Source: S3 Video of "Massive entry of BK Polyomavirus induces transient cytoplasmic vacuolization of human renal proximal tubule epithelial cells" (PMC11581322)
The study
The authors infect cultured primary human renal proximal tubule epithelial cells (RPTECs) with BKPyV and ask whether the virus causes cytoplasmic vacuoles (clear, membrane-bound compartments), and what role, if any, these play in the viral replication cycle.

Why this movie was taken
It is one of a series comparing infectious doses (MOI 0.1 to 200) and mock infection. Here the dose is MOI 1 (about one infectious unit per cell); in the standard protocol the inoculum is removed after 2 hours. Grey is oblique-contrast widefield microscopy of live cells, showing cell shape and texture. Green is CellTox Green, a DNA stain that cannot cross intact membranes, so it marks only damaged or dead cells. Single panel, 20x objective, 37°C. One image every 30 min from 3 to 96.5 hours post-infection (hpi, clock printed in the frame). Scale bar 50 µm.

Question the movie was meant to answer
Do the infected cells form vacuoles, when and in which cells, and how does this relate in time and place to cell damage and death?

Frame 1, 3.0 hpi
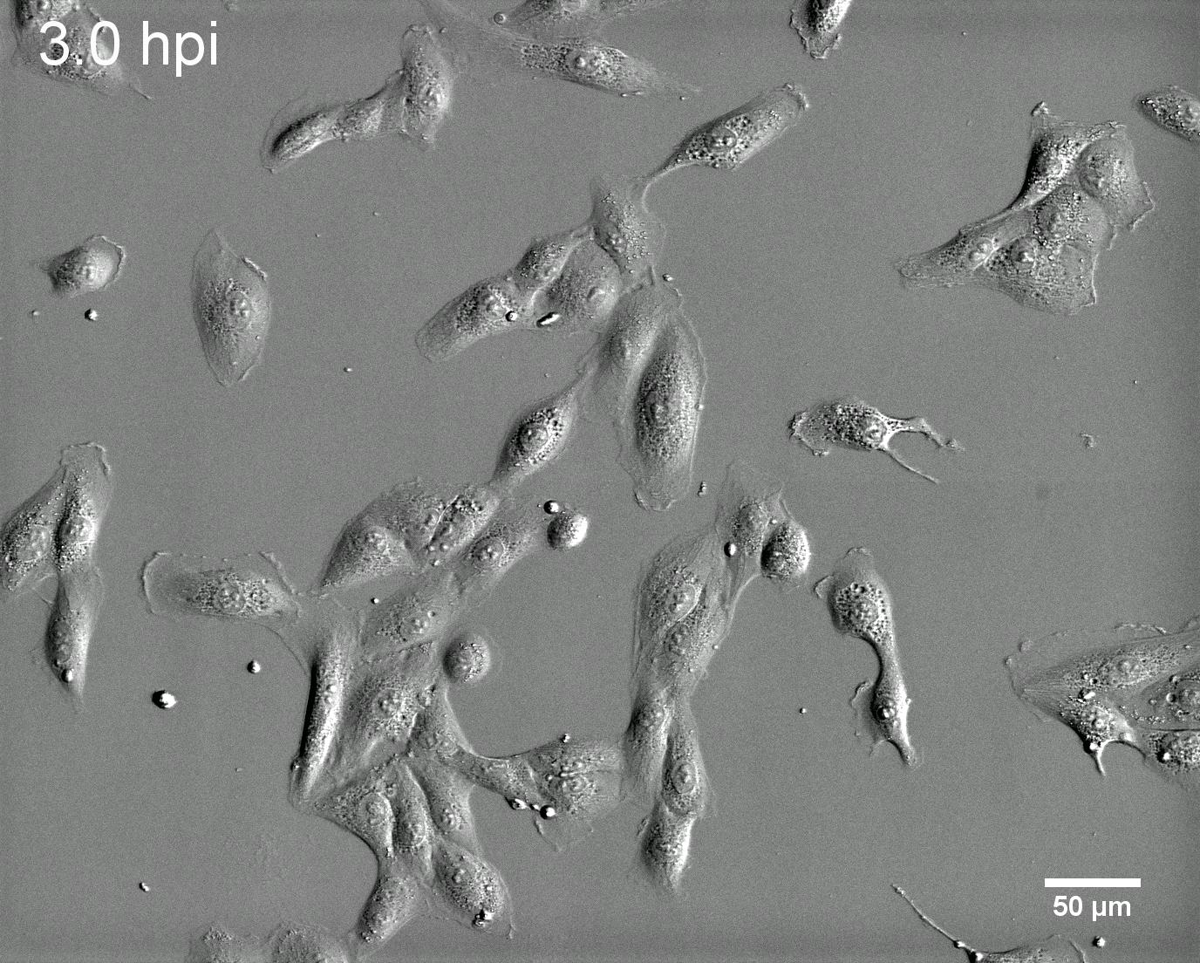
These are human proximal tubule epithelial cells, the kidney cells that normally reabsorb filtered solutes and protein through very active endocytosis. BKPyV, a non-enveloped DNA virus, exploits that uptake: in other work its capsid protein VP1 binds gangliosides at the surface, and virions travel through endosomes to the ER and then the nucleus. Large T antigen typically appears at about a day, and late capsid proteins and progeny follow at roughly two to three days. At MOI 1, random (Poisson) delivery predicts that about 63% of cells receive at least one infectious unit, so infected and uninfected neighbours should share this field.

At 3 hpi the inoculum should be gone and most virions are probably still in transit. The cells look healthy: they form loose islands with free space, spread thin ruffled lamellipodia, and show clear nuclei with prominent nucleoli. A few are rounded, possibly dividing or poorly attached. No cell takes up CellTox Green, so membranes are intact.

Many cells already hold small perinuclear granules and vesicles, and a few contain slightly larger ones. These probably are endosomes, lysosomes or lipid droplets, and this early they set the baseline against which any virus-linked vacuoles must be judged.

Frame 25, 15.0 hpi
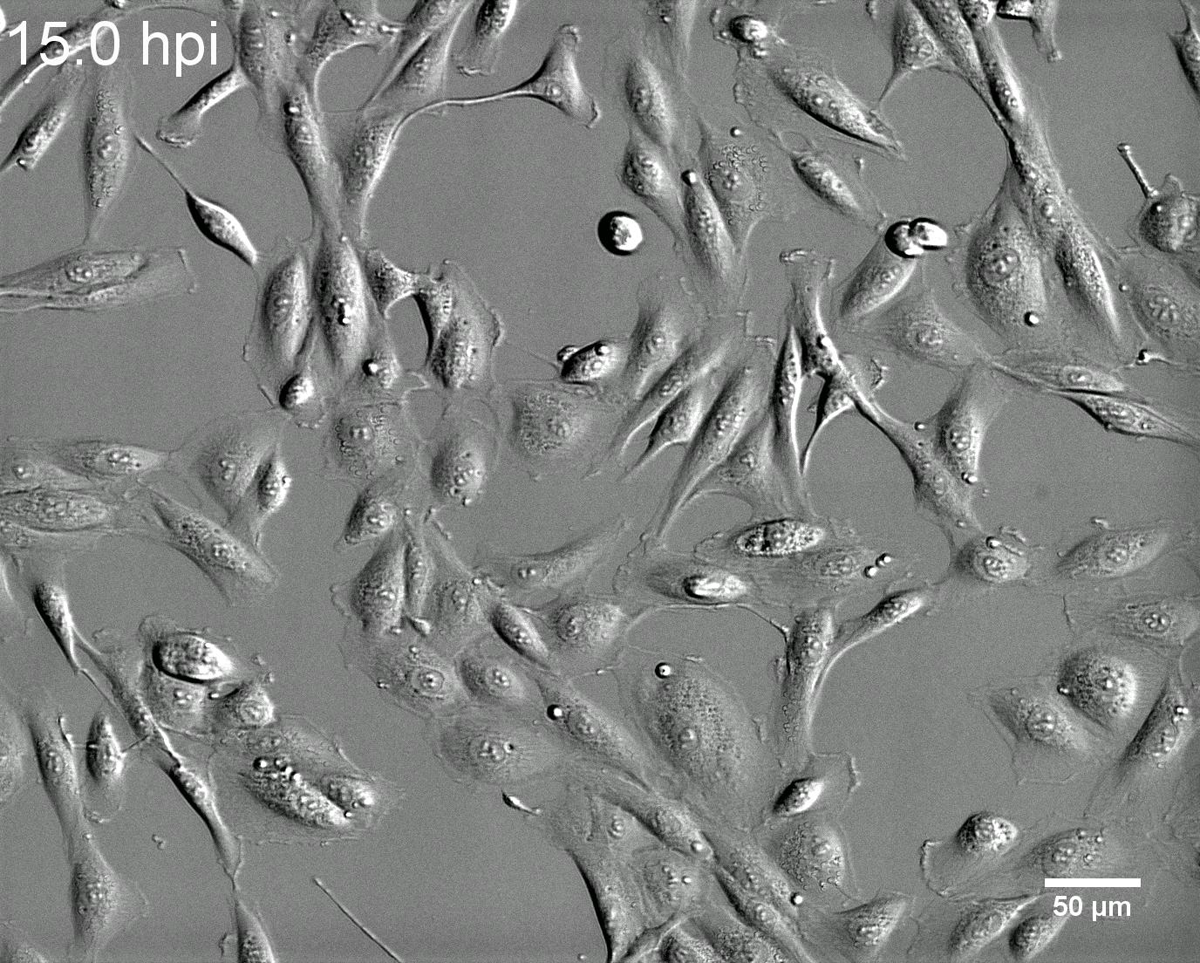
The cells are proliferating and migrating, with no visible cost from infection yet. Cell number in the field roughly doubles in 12 h, and tightly rounded cells and bright paired bodies recur throughout, most likely mitoses and newly separated daughters. Cells also elongate, trail thin tails and rearrange between islands, so immigration probably adds to the gain. Growth factors in the medium are the likelier driver: large T antigen, which can push cells into S phase by inactivating Rb, should only be starting to accumulate. Cycling hosts would suit a virus that borrows the cell's DNA replication machinery.

No clear population of vacuolated cells has appeared. Perinuclear vesicles persist, but many cells look smoother than at 3 hpi, suggesting that some of the early vesicles were transient, perhaps a response to handling or fluid uptake. Virus entry at this dose therefore leaves no obvious lasting vacuolation. CellTox Green remains absent, even from the rounded cells, so they have not lost membrane integrity, although early apoptosis in a few cannot be excluded.

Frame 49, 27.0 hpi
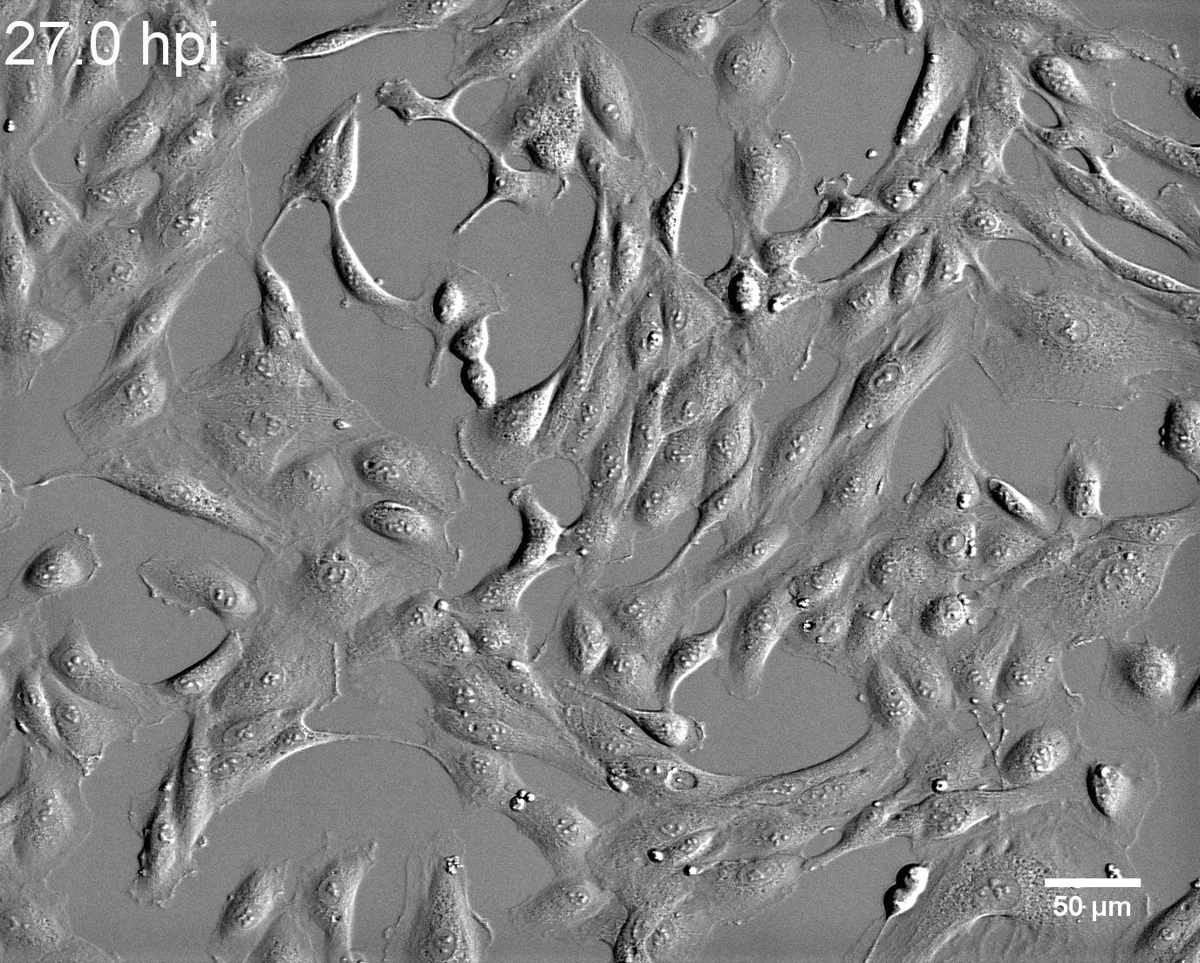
The epithelium is still building itself by division, migration and spreading, while any viral program stays hidden at this resolution. Islands join into broader, more continuous sheets. Neighbours rearrange within a couple of hours and gaps close in one place as others open, so junctions are still loose. Rounded cells and bright pairs keep appearing, probably mitoses. Some cells have flattened into very broad shapes with faint parallel striations, probably actin stress fibers, which suggests strong substrate adhesion.

In other work with these cells, large T antigen is produced at about this time and viral DNA replication begins, with capsid proteins following later. Nuclei here still look clear with prominent nucleoli, so the infected majority expected at MOI 1 cannot be picked out by eye.

Small vesicles persist around nuclei, and a few cells are conspicuously granular, but no group of large, clear vacuoles has formed. CellTox Green remains absent, so early infection has not breached plasma membranes.

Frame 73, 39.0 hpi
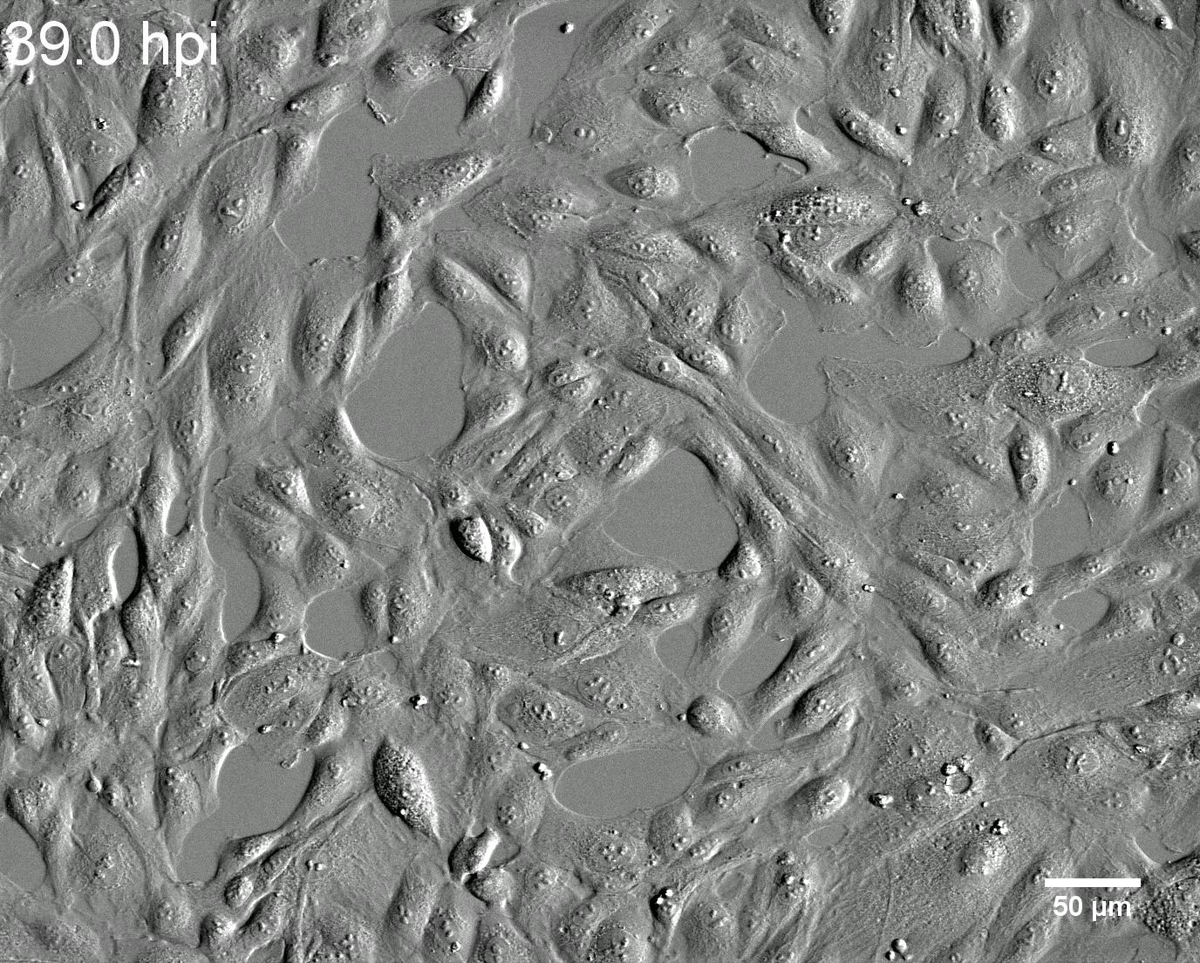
The epithelium is approaching confluence, and the first clearly vesicle-filled cells now stand out in it. Up to about 33 hpi the sheet was still loose: cells pulled apart and opened wide gaps while rounded cells and bright pairs, probably mitoses, kept appearing. Over the next six hours cells spread back across the space, leaving mostly small, smooth-edged holes. Cell gain, spreading and firmer neighbour contacts probably all contribute, so infection is not visibly halting growth at population level.

One cell in the upper sheet holds a cluster of distinct, clear vesicles, and a few scattered cells are coarsely granular, while their immediate neighbours look smooth. These could be early virus-linked vacuoles, since late gene expression plausibly begins about now. However, a granular cell was already present at 27 hpi, and swollen endolysosomes or lipid droplets would look similar. So few cells, against an expected infected majority, cannot settle it.

CellTox Green is still absent, so even the vesicle-rich cells retain intact membranes.

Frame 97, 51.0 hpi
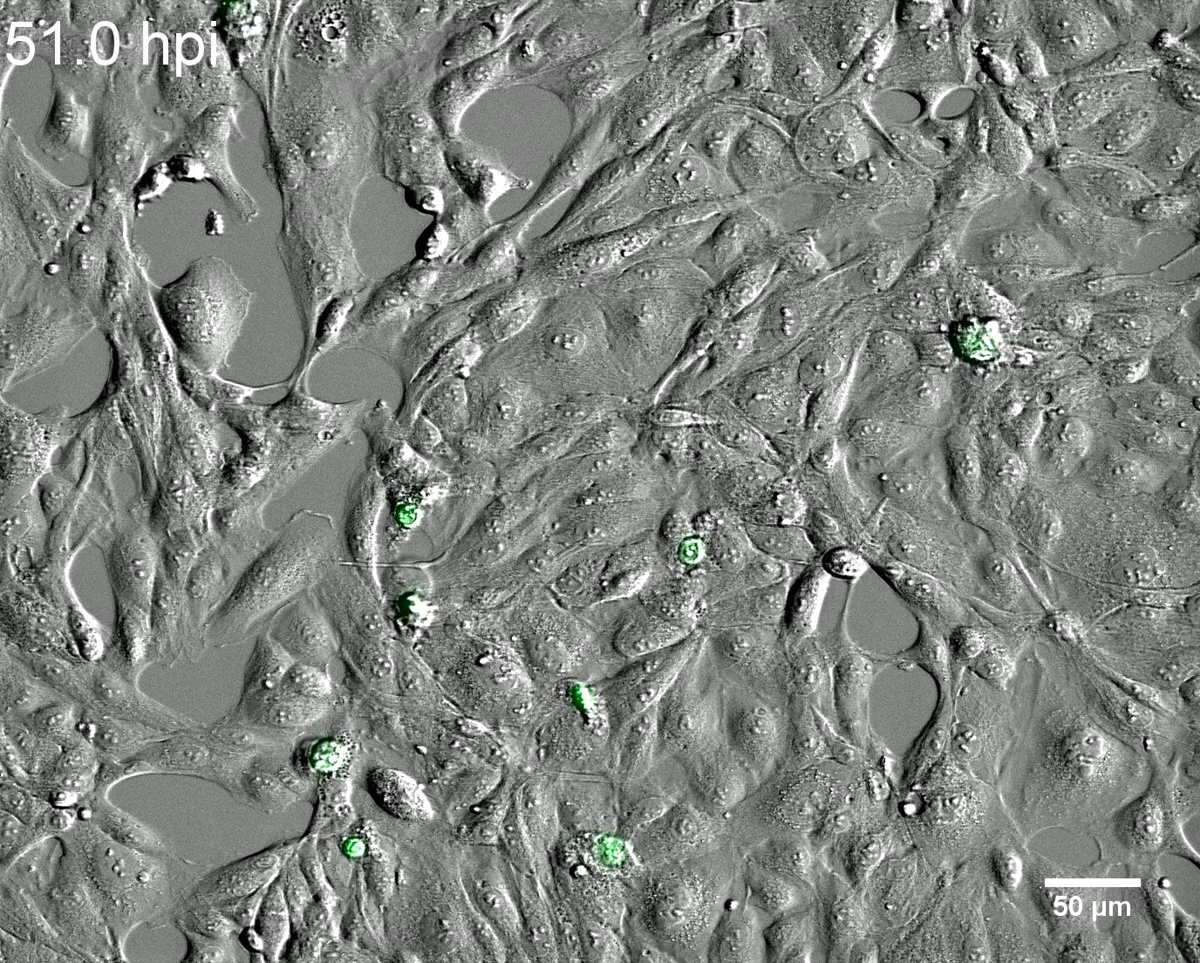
The infected culture has begun losing cells. Plasma membranes fail one cell at a time: the first CellTox Green signal appears at 42 hpi, in the nucleus of a flat cell without large vacuoles, and about nine stained bodies are present by 51 hpi, scattered among intact neighbours. The broad, coarsely granular cell on the right side of the sheet at 39 hpi is among them. It stays spread until 44.5 hpi, then within 30 min collapses, sheds blebs and stains. Granularity therefore preceded membrane failure there, but one cell cannot show that vacuoles cause death.

At the upper edge the order is reversed. A tall cell blebs at 48 hpi and stains by 48.5 hpi; a flat, smooth cell beside it then probably becomes the one that fills with vesicles from 49 hpi and holds clear vacuoles up to about 9 µm by 51 hpi, still unstained. Elsewhere, clear vesicles stand out in few living cells.

This timing fits late infection: in polarized cells of this type, progeny release begins at 48–58 hpi (PMC10491296). Mock-infected cells of the same series show only three or four stained bodies at this age, so ordinary culture death explains at most part of the loss. Gaps reopen on the left as cells contract and pull apart, so the firmer contacts I inferred at 39 hpi were not lasting.

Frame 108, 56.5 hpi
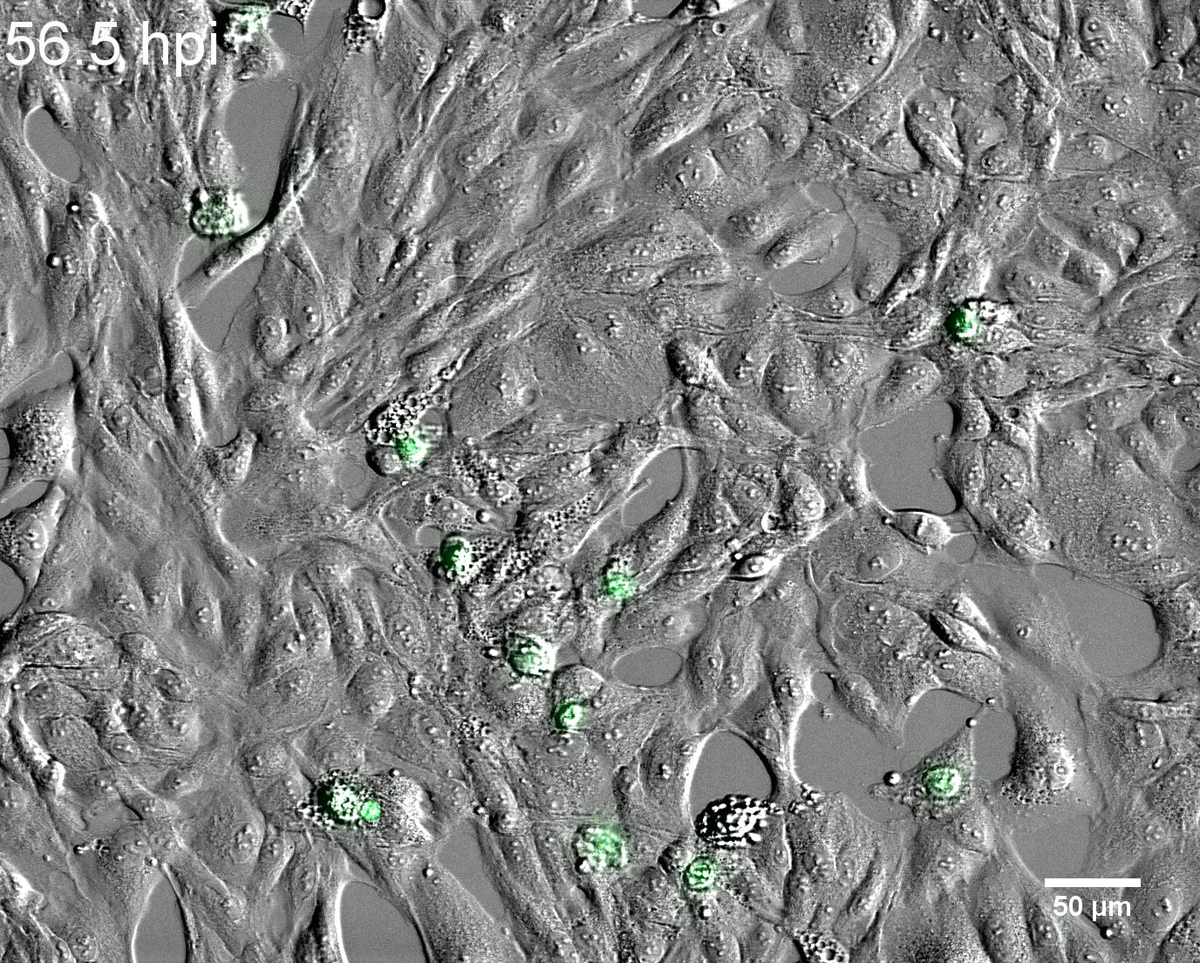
Vacuolation now becomes conspicuous, and it gathers around cells that have already lost membrane integrity. At 51 hpi a granular cell touches a CellTox Green-positive body left of centre. By 52–53 hpi clear vacuoles crowd around that body, and they remain large and foamy at 56.5 hpi. More vacuolated, unstained cells appear nearby from 54.5 hpi, a flat foamy cell appears near the lower edge by 55.5 hpi, and vacuoles in the upper-edge cell reach about 12 µm. As at the upper edge before, death comes first.

One likely explanation is that ruptured cells release progeny, and adjacent cells bind and endocytose a far larger local dose than the inoculum gave. In the related virus SV40, released progeny binding a surface ganglioside triggers vacuoles, yet capsid protein is not found inside them (PMC4807364), so swelling need not mean virus-filled compartments. Engulfment of debris, or vacuoles belonging to the dying cells themselves, would look similar.

Stained bodies rise from about nine to thirteen. The large cell in the upper-left gap is finely granular but not foamy at 55 hpi, and 30 min later it is a compact, stained body, so visible vacuolation seems unnecessary for death. A granular cell at the lower gap becomes a ball of blebs between 56 and 56.5 hpi, still unstained, probably dying rather than vacuolated. Most of the sheet remains spread, unstained and unvacuolated.

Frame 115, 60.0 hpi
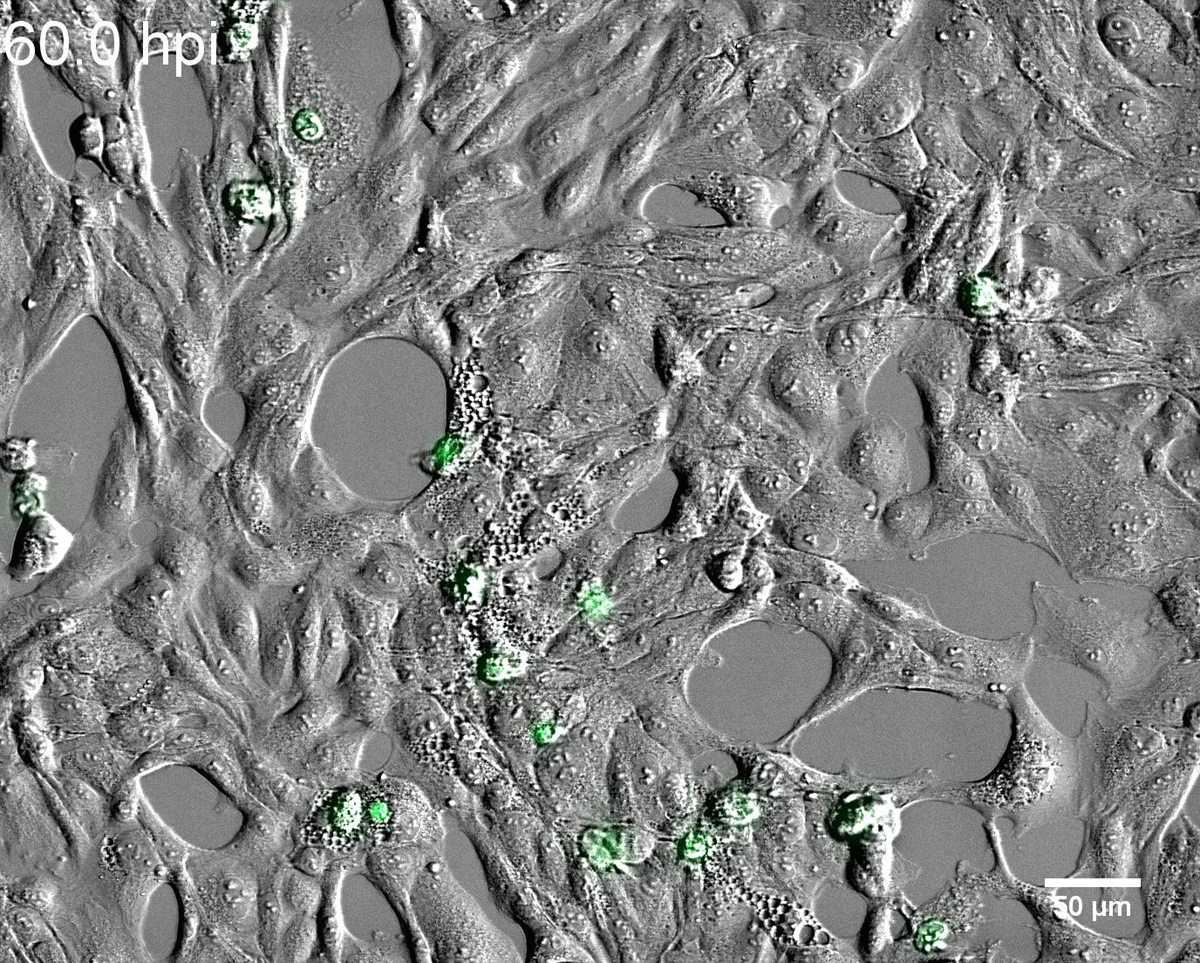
Vacuolation is spreading and maturing among living cells beside the dead ones. Left of centre, flat, unstained cells between the CellTox Green-positive bodies now form a connected foamy patch with larger, clearer vacuoles. Near the lower edge, the flat foamy cell seen at 56.5 hpi grows a second patch with vacuoles up to about 10 µm, and from about 58 hpi foam extends from it to a pair of stained bodies. Enlargement over hours fits endolysosomes that swell and fuse, probably as they respond to virus or debris from ruptured neighbours. Their membranes stay intact, so vacuoles do not quickly kill the host.

Stained bodies rise from about 13 to 17. The blebbing cell at the lower gap stains within 30 min, which confirms that its bubbles were terminal. A flat, finely granular cell at upper left stains while still spread, again without large vacuoles.

The pattern is not absolute: one vesicle-filled cell beside an upper gap has no stained neighbour, and it contracts as it becomes coarser. Gaps widen as surviving cells retract.

